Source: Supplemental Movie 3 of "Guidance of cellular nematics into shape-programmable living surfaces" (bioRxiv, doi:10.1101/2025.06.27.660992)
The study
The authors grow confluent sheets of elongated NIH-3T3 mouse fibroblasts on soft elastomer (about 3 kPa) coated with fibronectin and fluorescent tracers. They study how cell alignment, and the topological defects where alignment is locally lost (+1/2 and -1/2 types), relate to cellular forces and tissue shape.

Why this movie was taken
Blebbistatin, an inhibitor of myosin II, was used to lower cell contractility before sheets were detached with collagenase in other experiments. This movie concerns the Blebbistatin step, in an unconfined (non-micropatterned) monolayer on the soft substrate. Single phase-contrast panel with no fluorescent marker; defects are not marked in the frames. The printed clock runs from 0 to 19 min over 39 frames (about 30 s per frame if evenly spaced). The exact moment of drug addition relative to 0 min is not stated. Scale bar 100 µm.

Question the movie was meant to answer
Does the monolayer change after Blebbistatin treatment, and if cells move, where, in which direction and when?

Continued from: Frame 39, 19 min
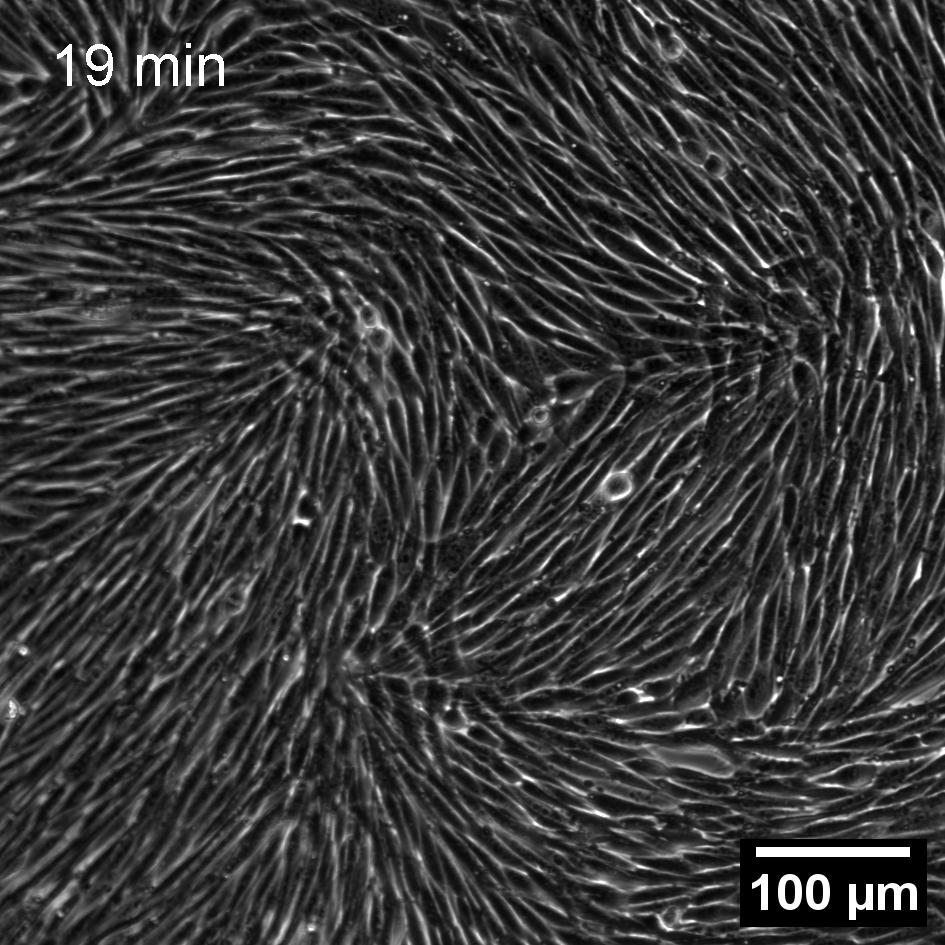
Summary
Crowding aligns the elongated NIH-3T3 cells. Their myosin II pull is probably balanced by the stretched soft gel, by neighbours and by adhesions, with the balance uneven where alignment bends sharply at comet-like +1/2 cores. The sheet deforms around these cores, toward their heads, almost from 0 min. Core cells move nearly 2 µm/min within the first minute, hold that pace with a slight peak near 5-7 min, slow gradually from about 10-12 min, and still creep at 19 min at about half the peak rate. Cells at the two similarly oriented cores travel about 25-28 µm, and those at the oppositely oriented core about 15 µm the opposite way. Fibroblasts between the first two move about 13-18 µm, and the margin ahead of one core about 14 µm, while most of the top and lower-left margins move only a few. Alignment and most neighbour relations persist, and no gap opens. At least three cells visibly complete cleavage into two bodies. This fits recoil of gel and sheet as Blebbistatin lowers, but probably does not abolish, myosin II tension; neither tension nor gel strain was measured here.

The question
The monolayer does change: cells move locally, from tail toward head at the +1/2-like cores, while the large-scale pattern survives. Comparing 0, 5 and 10 min shows the main displacement; 15 and 19 min show the slowing. Opposed directions at oppositely oriented cores rule out stage drift. The movie therefore answers where, which way and when clearly, on its own clock. The cause is supported by comparison: in the study's untreated sheet (Supplemental Movie 1), cells shift only about 1 µm relative to one another in 10 min, against about 15 µm at these cores. The authors' caption attributes the motion to relaxation of the elastic substrate. Still, it is a different sheet, drug addition is not timed, there is no washout, and phase contrast alone cannot separate gel recoil from crawling. Creep at 19 min means the end point was not captured.

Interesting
1. The spot between the two similarly oriented cores, where three domains meet as a -1/2 defect, has its cells carried about 13-18 µm along with the neighbouring +1/2 cores. At a similar-looking meeting of domains farther down, cells move about 13-18 µm in another direction, into the lower domain. Recoil is thus not limited to +1/2 cores. High confidence in the motion, low in whether -1/2 stress or neighbouring +1/2 cores drive it; test by director mapping with bead-displacement maps across many defects.

2. Cells divide during the treatment. Near the oppositely oriented core, one cell goes from metaphase plate (about 7-11 min) through anaphase (about 12 min) to two daughters (about 15 min); two others cleave around 9-12 min, and a round cell beside one core probably by 15-18 min. Either enough myosin II stays active, or furrows close with help from adhesion. High confidence in furrowing, low in the cause and in final abscission; test with myosin and nuclear labels over several inhibitor doses.

3. A spindle-shaped cell in the oblique domain rounds by about 2-5 min and stays round and undivided to 19 min. It may be in early mitosis or weakly attached. Rounding is clear, cause uncertain; test with DNA and adhesion labels.

